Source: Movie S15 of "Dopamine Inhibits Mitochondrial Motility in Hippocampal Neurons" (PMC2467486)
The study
The authors film mitochondria in axons of cultured rat hippocampal neurons (from E18 embryos, used at 17–21 days in vitro) and test how dopamine, serotonin and drugs acting on dopamine D1 and D2 receptors affect their motility.

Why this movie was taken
It is one part of a four-hour recording of one axon segment, with short breaks for changes of medium and drug: untreated, bromocriptine (D2 agonist), then two hours after washout with SKF38393 (D1 agonist). By its caption, this is the first hour after washout, with SKF38393 added. Mitochondria carry a red fluorescent protein (MitoTurboRFP, lentivirus). Widefield fluorescence, 63× objective, one frame every 10 s; printed clock 00:00:00 to 00:59:49. Scale bar 10 µm. The blue lines are a drawn overlay that the paper does not explain; they appear to outline the imaged axon segment.

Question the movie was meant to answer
Do mitochondria in this axon segment move during this hour, and if so how many, in which direction, and does this change over time?

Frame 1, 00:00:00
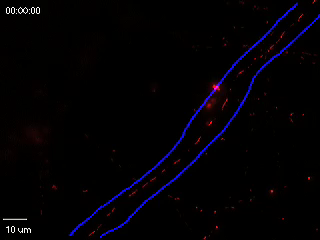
The axon's mitochondria are spaced in single file along a thin process that is itself unlabelled, so MitoTurboRFP reveals the organelles and, through their alignment, the axon's path. Within the outlined stretch, roughly 130 µm long, I count about twenty separate rods and dots, mostly 1-5 µm long and lying parallel to the axon, with dark gaps between them.

In neurons generally, kinesin-1 carries mitochondria toward microtubule plus ends (away from the soma in axons) and dynein carries them back, through Miro-TRAK adaptors. Most axonal mitochondria are parked at any moment, often near synapses, supplying ATP and buffering calcium, while a minority travel. Dopamine receptors could shift that balance: D1 receptors typically raise cAMP and D2 receptors lower it. With SKF38393 named as the drug, this hour asks whether D1 activation supports movement after earlier bromocriptine. The row of mitochondria here matches the end of the recording captioned as the second washout hour, so this is probably the later of the two SKF38393 hours.

The population now looks discrete and elongated, without the swollen, rounded forms expected of a badly stressed axon. One frame cannot separate parked from moving mitochondria, and no soma or growth cone identifies which direction is anterograde. The bright cluster and blurred patches beside the row are probably debris rather than axonal mitochondria: a similar bright mass drifts in from outside the axon and settles here in that other recording.

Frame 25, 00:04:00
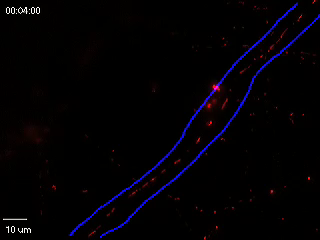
Nearly all the axon's mitochondria stay parked over these four minutes. From the bright cluster down through the sparser stretch, each rod keeps its place, spacing and orientation, so none of them is being hauled along the axon. Stationary mitochondria are probably held by anchoring to microtubules or actin, or by motors that are not engaged; syntaphilin is one known axonal anchor.

The smallest organelles are less fixed. In the widest gap of the sparser stretch, a dim dot jitters by about 1-2 µm without leaving, as a small mitochondrion would if it were tethered or tugged both ways. Farther from the cluster, another dim dot appears about 1.5 µm ahead of a beaded rod by two and a half minutes and stays there.

In the more crowded stretch beyond the cluster, one rod gains a thin extension of roughly 2 µm on the side away from the cluster, present within the first minute or two and kept afterwards. A second, nearer the cluster, looks longer by four minutes, where faint dots had been. Motors may be stretching a tubule, or small mobile mitochondria may have stopped against parked ones; fusion cannot be distinguished from contact. The whole image refreshes in the last frame, so detail that sharpens only there is weak evidence.

No mass mobilisation is visible so far with SKF38393.

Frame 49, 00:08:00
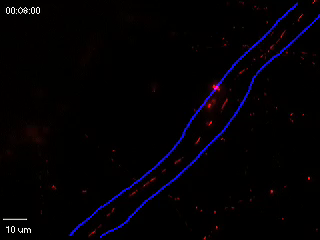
Parking still dominates for the axon's rods, which hold almost the same order and spacing as four minutes ago, but small mitochondria are moving between them. In the sparser stretch, the dim dot in the widest gap drifts about 3 µm toward the cluster by a little over five minutes, then turns round and reaches the neighbouring rod on the other side by eight, some 6 µm back. A reversal at 0.03-0.05 µm/s, far below the usual speed of a free motor-driven run, would fit opposing motors or a tether.

The quicker event starts in the crowded stretch. The rod nearest the bright cluster loses its faint end on the side away from the cluster, and within about a minute dim signal appears beyond its cluster-facing end, then successively closer to the cluster, beside the next dot and just past it. Loss behind and gain ahead over roughly 10 µm, at about 0.15 µm/s, favours a small mitochondrion leaving the rod over a tubule end that was merely pulled and released. It is too dim to follow beyond the cluster, and its polarity is unknown.

SKF38393 is therefore accompanied by small-organelle traffic and no visible release of the parked rods by eight minutes, but this recording alone cannot tell whether it changes motility.

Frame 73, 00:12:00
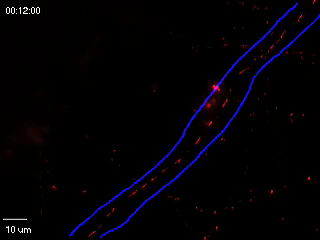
A small mitochondrion probably runs along the axon toward the cluster, past rods that all stay parked. At about 8:10 a dim dot appears in the gap before the far pair of the sparser stretch; twenty seconds later a dot lies beyond that pair, some 11 µm on. If they are one organelle, it moves at about 0.6 µm/s, close to the mean of 0.5-0.6 µm/s reported for moving mitochondria in cultured hippocampal axons (PMC5400476). It then seems to slow among the rods ahead: signal appears in the gap beyond the beaded rod by nine and a half minutes, then successively farther on, and enters the gap before the widest one after eleven. It is hidden each time it lies against a rod, so one continuous run is an inference.

As this signal passes, an elongated rod in the same stretch comes to read as two pieces with a gap. This could be fission or two abutting mitochondria separating. In the widest gap, the dim resident dot leaves its rod and returns to mid-gap.

Beside the bright cluster, the long rod's faint end away from the crowded stretch lengthens and then shortens. The next mitochondrion along gains a thin side arm late in the interval, making a V. Motors pulling a tubule would fit, as would a small mitochondrion arriving from a crossing neurite; the arm must persist to count.

The larger mitochondria remain anchored while small traffic passes, with no visible mobilisation of the population by SKF38393.

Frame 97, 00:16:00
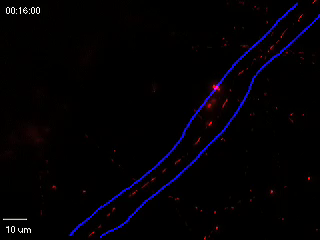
A small mitochondrion probably continues along the axon toward the cluster, with a pause beside a parked rod. In the first half minute, signal crosses the widest gap of the sparser stretch and reaches the near end of the next rod. After about two minutes there, a dim, elongated dot appears beyond that rod and moves about 2 µm toward the cluster in ten seconds, roughly 0.2 µm/s, then joins the short rod nearest the cluster by fifteen minutes. The direction matches the earlier run, so one stop-and-go organelle is plausible, though it is hidden at each rod and two separate ones would look the same. Its polarity is unknown. The dim dot that had lingered in the widest gap is no longer distinct after about 13:40.

The short rod's faint side arm separates and shifts about 2-3 µm sideways toward the outline, and by sixteen minutes the rod stands without it. The arm failed the persistence test, so it was probably a separate organelle on a crossing neurite rather than a tubule pulled from the rod.

Elsewhere in the sparser stretch, one rod lengthens toward its neighbour, probably by tubule extension or docking. SKF38393 has still not visibly mobilised the parked majority.

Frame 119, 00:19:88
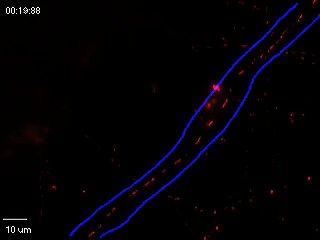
Most of the axon's mitochondria remain held in place to about twenty minutes, while small ones advance between them. Past the short rod nearest the cluster, a dim dot stands clear by about 16:30, then moves some 4 µm onward between 17 and 19 minutes and merges with the near end of the long rod beside the cluster. This continues the earlier direction at about 0.04 µm/s and could be the organelle that had reached the short rod, but a fainter dot was already near this place, so the link is a guess.

In the crowded stretch, a dot that had stood beside the rod nearest the cluster draws out and moves about 4 µm away from the cluster between 17 and 18:40, again at about 0.05 µm/s. Small mitochondria pulled intermittently past anchored ones would fit both movements.

In the sparser stretch, the rod that had reached toward its neighbour is shorter within the first minute, and ends about 1-2 µm shorter at the side away from the cluster. That weakens lasting fusion as the explanation. A tubule drawn out and released would fit, as would a small mitochondrion pausing and leaving.

The short rod has not regained its side arm, consistent with a separate organelle having passed. SKF38393 has still produced no visible mobilisation of the parked majority.

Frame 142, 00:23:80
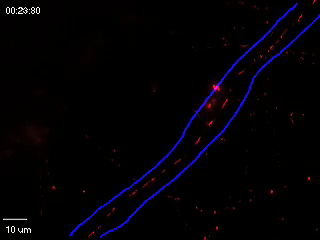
The axon still holds its mitochondria in place: between about twenty and twenty-four minutes every larger rod keeps its position in the row, and none makes a sustained run. Movement is again confined to the ends of rods and to small, dim organelles.

In the sparser stretch, the rod that had shortened now reaches about 1 µm farther on the side away from the cluster and looks thinner, while its other end stays put. Repeated lengthening and shortening at one place favours a tubule tip drawn out by motors from an anchored body, though small mitochondria arriving in turn remain possible.

The long rod beside the cluster stays brighter than before, mainly in its middle. The dim dot that merged with it has not reappeared, so a small mitochondrion docked alongside would fit, with fusion indistinguishable from overlap. In the gap before the short rod, faint dots are rearranged by 1-2 µm, without a track I can follow or a consistent direction; they are probably small mitochondria jostling locally.

More than twenty minutes into this recording, there is therefore still no visible release of the parked majority with SKF38393.

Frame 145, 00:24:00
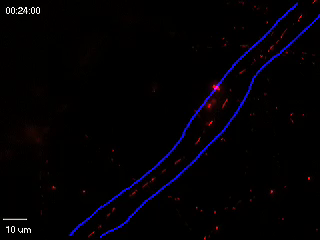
The axon's mitochondria remain parked over this very short interval, about 20 seconds at the stated frame rate. An actively transported mitochondrion moving at 0.2-1 µm/s would cover roughly 4-20 µm in that time, but every resolved rod in the segment keeps its place in the row, so none is in sustained transport at this moment.

The only candidate for movement is the rod nearest the bright cluster in the crowded stretch. Its end away from the cluster reaches slightly farther first, and its cluster-facing end then follows, for a net shift below about 0.5 µm. That order would fit a brief motor tug against an anchor. However, the shift is close to the detection limit, and the whole image sharpens slightly in the last frame, so I would not count it as transport unless it continues.

This adds no evidence that SKF38393 mobilises the population, and 20 seconds is too short to show a trend.

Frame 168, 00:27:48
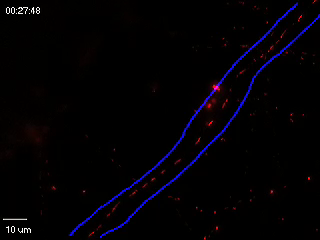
Two thin mitochondria probably travel along the axon in this interval, both the same way and past neighbours that stay parked. The clearer one starts at the far end of the sparser stretch. Signal first joins the last rod to its thin neighbour at about 26 minutes, then forms a long process that reaches the far pair by 26:40 and extends from the pair's cluster-facing side at the end. That is roughly 13-15 µm toward the cluster at about 0.2 µm/s, with its rear leaving each place as its front advances, so one motor-driven organelle fits better than separate tubule tips. Polarity is still unknown.

The other leaves the long rod beside the cluster. Soon after 24 minutes that rod's middle dims so that it reads as two pieces, and a small dot appears just beyond it. The dot joins the next mitochondrion by 25 minutes, stretches past it, crosses the dark gap in steps from 26:30 and reaches the first rod of the crowded stretch by the end, about 11-12 µm in three minutes. The undocking of the small organelle that had merged with this rod would explain the change without fission of the rod itself.

Two runs with the rest parked show traffic, but not that SKF38393 has mobilised the population.

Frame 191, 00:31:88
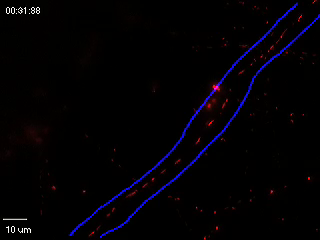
The thin mobile mitochondrion probably makes a second hop along the axon, then stalls beside a parked neighbour. The extension that had reached from the far pair toward the cluster is gone within about the first minute, leaving two short rods. At the same time, the next rod toward the cluster gains a faint tail on its near side, some 5-6 µm further on. Loss in one place and gain in the next, in the same direction as before, favours one travelling organelle over separate tubule tips and strengthens the earlier reading.

The fast phase then ends: the tail remains for three minutes, drawing in by only 2-3 µm toward its neighbour. Motors may have disengaged or met an anchor, with slow creep alongside the parked rod; docking and fusion look the same here.

The second traveller passes the first rod of the crowded stretch within the first minute. The rod brightens, its far end lengthens, and a distinct dot then stands some 5 µm beyond it and stays there. This takes the run past the cluster in the same axonal direction, now also stalled.

The large rods stay parked. Two stop-and-go travellers of unknown polarity still show no general mobilisation with SKF38393.

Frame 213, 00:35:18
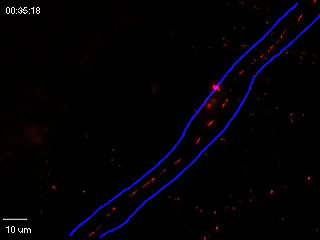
The slow traveller probably resumes its run toward the cluster, passing its parked neighbour and reaching the next pair. Its tail persists for about the first half minute, then disappears, leaving the host rod shorter and beaded. Over the next minute the following rod lengthens toward the cluster, and by about 34-35 minutes it bridges a gap of roughly 2 µm to the dot beyond, forming a nearly continuous line about 6 µm long.

Loss behind and gain ahead, now for a third time in the same direction, supports one organelle pausing at successive parked mitochondria rather than fusing permanently with the first. The implied advance of perhaps 8-10 µm averages about 0.05-0.06 µm/s, slow enough to suggest interrupted motor pulling. The bridging rod could instead be sending out its own tubule, and fusion with the dot remains unproven.

The next short rod exchanges small pieces with this group. In the first half minute, a faint dot leaves its near end and moves a few micrometres away from the cluster to the dot of the pair, shortening the rod by about 1 µm. At 35 minutes a brighter speck appears on the pair's cluster-facing side and settles close to the same short rod. Small organelles can therefore move either way past parked ones.

Most others stay parked, and SKF38393 still shows no general mobilisation.

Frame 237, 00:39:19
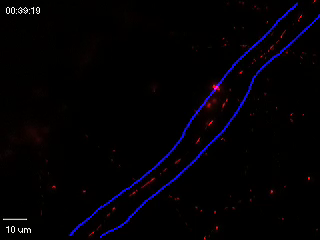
The traveller no longer advances visibly: the joined mitochondrion in the sparser stretch stays in place for four minutes as a nearly continuous rod, about 6-7 µm long. Its brightness is more even by the end, with the former dot standing out less. That would fit fusion and sharing of the matrix-targeted MitoTurboRFP, but close alignment could look the same. The rod also reaches slightly farther away from the cluster, so its ends are still flexible.

The small speck that came to rest in the gap on the cluster-facing side stays beside the next short rod throughout. It becomes more distinct from about 38-39 minutes as that rod draws up by almost 1 µm toward the cluster and the space between them opens. It is therefore a separate small organelle pausing here, or a piece of the joined rod that left, rather than a fragment newly shed by the short rod. The long rod did not shorten, so wholesale departure of the traveller is unlikely.

In the crowded stretch, the rod nearest the cluster shortens to about half its former length within the first minute or two, but its centre brightens and its total signal barely changes. Contraction or a tilt out of the image plane would fit that better than loss of a piece. Most other mitochondria stay parked, with no general mobilisation under SKF38393.

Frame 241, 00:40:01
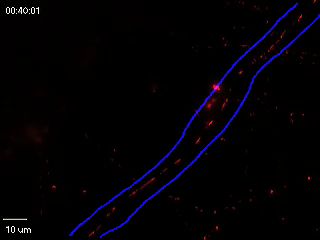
The axon's mitochondria stay parked over this short interval, about 30 seconds at the stated frame rate, and no resolved rod changes its place in the row. The long joined mitochondrion keeps both its ends and its length of about 6-7 µm. The traveller is therefore still stalled there, if it is part of that rod, but holding position does not separate fusion from tight docking.

The speck in the gap also stays put beside the short rod, so it is not a small organelle passing through at transport speed. A faint link seems to join the two at the end. They may be a single mitochondrion with a thin, dim neck rather than a shed fragment, but that link is near the detection limit and the image sharpens slightly as it appears.

Thirty seconds of stillness is too short to show a trend and gives no sign of mobilisation under SKF38393.

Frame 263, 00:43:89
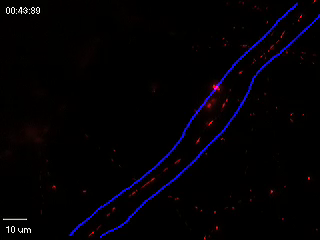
The small speck beside the short mitochondrion in the sparser stretch proves to be a separate, mobile organelle. Just before 42 minutes it moves about 1.5 µm away from the short rod toward the joined mitochondrion, opening a clear gap; by 42:30 it has come back. It then fades from the gap in the last half minute as signal gathers along the short rod, which would fit the speck moving onto that rod. A step back and a return look like opposing motors or a loose tether acting on one small mitochondrion, and argue against a dim neck of a single organelle. Without a membrane or division marker, an earlier fission cannot be excluded.

The long joined mitochondrion keeps its place and length, so the stalled traveller, if part of it, has not resumed. The short rod itself hardly shifts.

The other large rods remain parked. Nearly 44 minutes into this recording, small organelles are jostling locally without general mobilisation under SKF38393.

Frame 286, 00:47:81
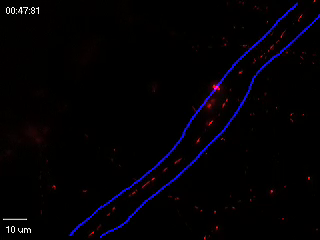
A small mitochondrion runs along the far part of the axon toward the cluster, and its steps can be followed across open gaps. From about 44:20 a dot leaves the thin mitochondrion beside the last rod, reaches the far pair, pauses against it for half a minute, and emerges on the pair's cluster-facing side at 45:30. It crosses the dark gap over the next minute and merges with the beaded rod, which brightens along its length. That is about 18 µm in two minutes, an average near 0.15 µm/s with pauses, so motor-driven transport is the simplest reading. Late in the interval fainter signal appears farther on, between the dot of the joined mitochondrion and the short rod, but this could be another organelle.

In the widest gap nearer the cluster, faint specks go the other way: from beside the rod there at about 45:20, successive positions lie farther from the cluster, some 5 µm in a minute and a half. They are dim, but their order suggests a small mitochondrion moving oppositely.

The joined mitochondrion comes apart again as its cluster-facing dot stands out and a narrow gap opens, which weakens lasting fusion. Undocking or retraction of a tubule would fit, as would fission after transient fusion.

The large rods stay parked, so SKF38393 accompanies occasional traffic, not mass mobilisation.

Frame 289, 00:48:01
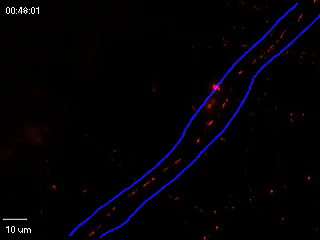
The axon's large mitochondria stay parked over this interval, about 20 seconds at the stated frame rate. The candidate for movement is in the sparser stretch, where a thin, faint process now runs from the cluster-facing end of the short rod beyond the split mitochondrion, about 1 µm clearly and fainter for another micrometre or two, nearly to its next neighbour. The rod's other end stays put. Signal had been gathering along this rod just before, so a small mitochondrion passing it toward the cluster is a good explanation; a tubule tip drawn out by a motor from an anchored body would look the same in so short a view.

The split mitochondrion keeps its gap, and its body looks slightly shorter and uneven. However, both changes sharpen only as the whole image refreshes in the last frame, so they may be older or partly artificial and must persist to count.

Nothing here suggests general mobilisation under SKF38393, and 20 seconds cannot show a trend.

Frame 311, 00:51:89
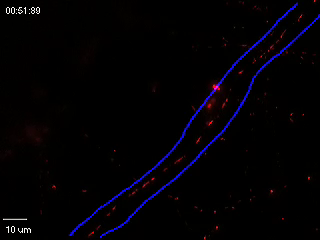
A thin mobile mitochondrion makes a fast run along the far part of the axon toward the cluster. At about 50:30 it projects as a thread from the thin mitochondrion beside the last rod. Over the next 40-50 seconds it stands alone in the gap, passes the far pair, appears as a thread on their cluster-facing side and lies just short of the beaded rod. That is some 13 µm at about 0.25-0.3 µm/s, with signal leaving each place as it appears in the next, so kinesin or dynein must be hauling a whole organelle rather than a tip. It merges with the beaded rod before the end.

Ahead of it, an earlier traveller probably finishes a hop. The short rod loses its extended tip within the first minute and the next rod briefly gains a faint tail on its near side. That rod then lengthens by about 2 µm at its cluster-facing end, from about 49 minutes until the end. Loss behind and gain ahead fits an advance of roughly 5-6 µm followed by a stall beside the parked rod, though separate tips remain possible.

The following rod also stretches about 1 µm toward the cluster while its far end stays put, which fits a motor-pulled tip. The split mitochondrion's body lengthens again early, and a gap to its dot is clear at the end. The other large rods stay parked, without general mobilisation under SKF38393.

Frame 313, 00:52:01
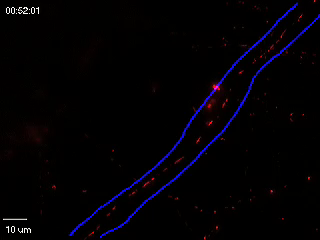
The earlier traveller, if the new extension is that organelle, stays stalled beside its parked host in the sparser stretch over this short interval, about 20 seconds at the stated frame rate. The rod keeps its reach toward the cluster, but its faint tip, set slightly apart before, now reads as continuous with the body. Closer docking, or a tubule that belongs to the rod itself, would fit. Fusion cannot be inferred, because the whole image refreshes in this frame, as at 48:01, and may have filled the gap.

The faster organelle that had reached the beaded rod is no longer separable from the rods around it. The gap between the split mitochondrion's body and its dot looks fainter than before, which could mean that it has arrived there, but the refresh could do the same. The last rod shows a faint extra tip on its side away from the cluster, which must persist to count.

The large mitochondria remain parked, so this brief view adds no certain movement and no general mobilisation under SKF38393.

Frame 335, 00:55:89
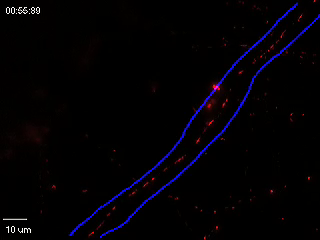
A small mitochondrion makes the longest continuous run of the recording so far, toward the cluster and past one parked rod after another. Soon after 52:30 signal passes the split mitochondrion and its dot, and by 53:00 a dot stands in the gap beyond. It then passes the short rod and reaches the earlier traveller's host by 53:50. After a pause of half a minute or so, a thin thread shoots across the widest gap in about 20 seconds, some 6 µm at roughly 0.3 µm/s, and passes the next rod. At the end it lies in the 5 µm gap before the cluster-side rod. In all it covers about 30 µm in three minutes, near 0.17 µm/s including pauses. The parked mitochondria keep their places, so they neither block nor join it for long.

At the far end, the extra tip beyond the last rod is followed within a minute by a 2-3 µm lengthening of the thin mitochondrion on the other side, which then persists. Another small organelle has probably entered, passed the last rod and stopped there.

The split mitochondrion's body draws away from its dot as the runner leaves, further weakening stable fusion. The earlier host keeps its extension. Traffic toward the cluster continues under SKF38393 without general mobilisation of the large rods.

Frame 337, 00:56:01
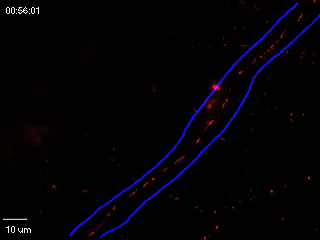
The small mitochondrion that has just run along the axon probably docks against the cluster-side rod. The separate dim thread in the gap on its sparser side now reads as a tail about 2-3 µm long, continuous with the rod. Over roughly 20 seconds, at the stated frame rate, its far end advances little and the rod itself does not move, so the run has slowed or paused. After the ordered advance along the gaps behind it, an arriving organelle meeting a parked one end to end explains the tail better than a tubule of the rod. The whole image refreshes in this frame, as at 48:01 and 52:01, so the join could be sharpening rather than contact, and it does not show fusion.

The preceding rod, the possible host of the earlier traveller, keeps its reach but looks less beaded, probably because of the refresh. The split mitochondrion keeps its gap, and the other large rods stay parked, so there is no sign of general mobilisation under SKF38393.

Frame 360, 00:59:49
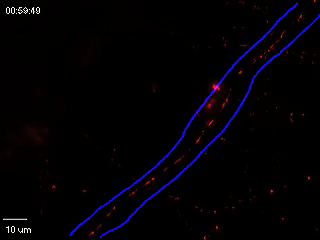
A thin mitochondrion probably runs past its parked neighbours toward and then alongside the cluster. The tail beside the cluster-side rod persists for about the first minute, then vanishes. Meanwhile a faint thread appears in the gap ahead, meets the long rod's near end by about 57-58 minutes, and projects 2-4 µm beyond its far end at the close. Ordered loss and gain over roughly 18 µm implies about 0.08-0.09 µm/s, continuing the run that began farther back.

A second small organelle leaves behind it. The earlier host's tip frays into specks that creep outward for two to three minutes. One then stands 3 µm clear by 59:10, reaches the next rod twenty seconds later and lies beyond that rod in the last frame, about 10 µm in 40 seconds. A stall followed by a release at about 0.25 µm/s fits motors re-engaging a docked mitochondrion. The split mitochondrion's body creeps back toward its dot, and the thin far-end one shortens.

Over this hour the large rods stay parked under SKF38393, while a handful of small travellers cross the segment, mostly the same way along the axon, stop-and-go and of unknown polarity. They appear in the first twenty minutes as well as later, so I see no clear onset. Without comparison hours, this recording cannot attribute the traffic to D1 activation.

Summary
MitoTurboRFP shows about twenty mitochondria in single file along this axon. In neurons generally, anchors such as syntaphilin hold many axonal mitochondria on microtubules (PMC4930613), while kinesin and dynein haul a mobile minority. This segment fits that arrangement: the large rods at 00:00:00 occupy nearly the same places at 00:59:49.

Anchored bodies still change shape. Rod ends extend and retract by 1–2 µm, through motor-pulled tubules or small mitochondria docking and leaving. In the sparser stretch, two neighbours form a nearly continuous rod by 35:18 and come apart again around 44–48 minutes.

Small, thin mitochondria travel past the parked ones. From 8:10 to 29 minutes, successive hops in one direction run the length of the sparser stretch and past the cluster, perhaps one organelle. Others follow at 26–35, 44–49 and 50:30–59:49 minutes, with one more leaving at 59. Open gaps are crossed at about 0.1–0.6 µm/s; long pauses beside parked rods lower the averages to 0.05–0.2 µm/s. The bright cluster is probably settled debris, not part of the axon.

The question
Mostly answered. Most mitochondria do not move along the axon. I infer about five or six small travellers. The open gap between the far pair and the beaded rod is crossed four times (8:30, about 27:30, 45:40 and 51:10), always toward the cluster, and one sequence continues past it into the crowded stretch. Two dim movements go the other way (about 6–7 and 45–47 minutes). Anterograde and retrograde cannot be assigned. Two gap crossings fall in each half hour, so traffic does not clearly change with time.

The other recordings of this segment give context. The mitochondria and debris here continue from the end of the file captioned as the second washout hour, so the two washout hours are probably swapped and this is the second. By the same measure, the untreated hour has at least six long runs, the bromocriptine hour about two, and the other washout hour several. That would fit traffic falling and returning, but this is one axon in one order, with recordings of unequal image quality; washout and SKF38393 cannot be separated.

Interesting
1. Travellers pause beside parked mitochondria, then leave. Shared docking sites, perhaps synapses, or physical crowding could stop them. Confidence in the pauses is moderate, because a dim organelle is hidden while it overlaps a rod and could be replaced by another. Photoactivating one mitochondrion, with a presynaptic marker and faster imaging, would follow a single organelle; losing syntaphilin would test anchoring.

2. Nearly all clear runs share one direction, whereas moving mitochondria in cultured hippocampal and cortical axons divide about equally between the two (PMC5400476). One motor may dominate for small mitochondria here, yet the untreated hour of this axon contains a run of about 100 µm the opposite way, so both directions are possible. With so few events confidence is low. EB3 comets would give microtubule polarity, and tracing the axon to its soma would name the direction.

3. The rod nearest the cluster in the crowded stretch falls to about half its length, from roughly 2 to 1 µm, around 36 minutes and stays short. Its centre brightens and its total signal barely changes, so contraction or tilting fits better than losing a piece by fission. I am fairly sure of the shortening, not of its cause. Z-stacks with a Drp1 marker and a photoactivated matrix label could separate these.

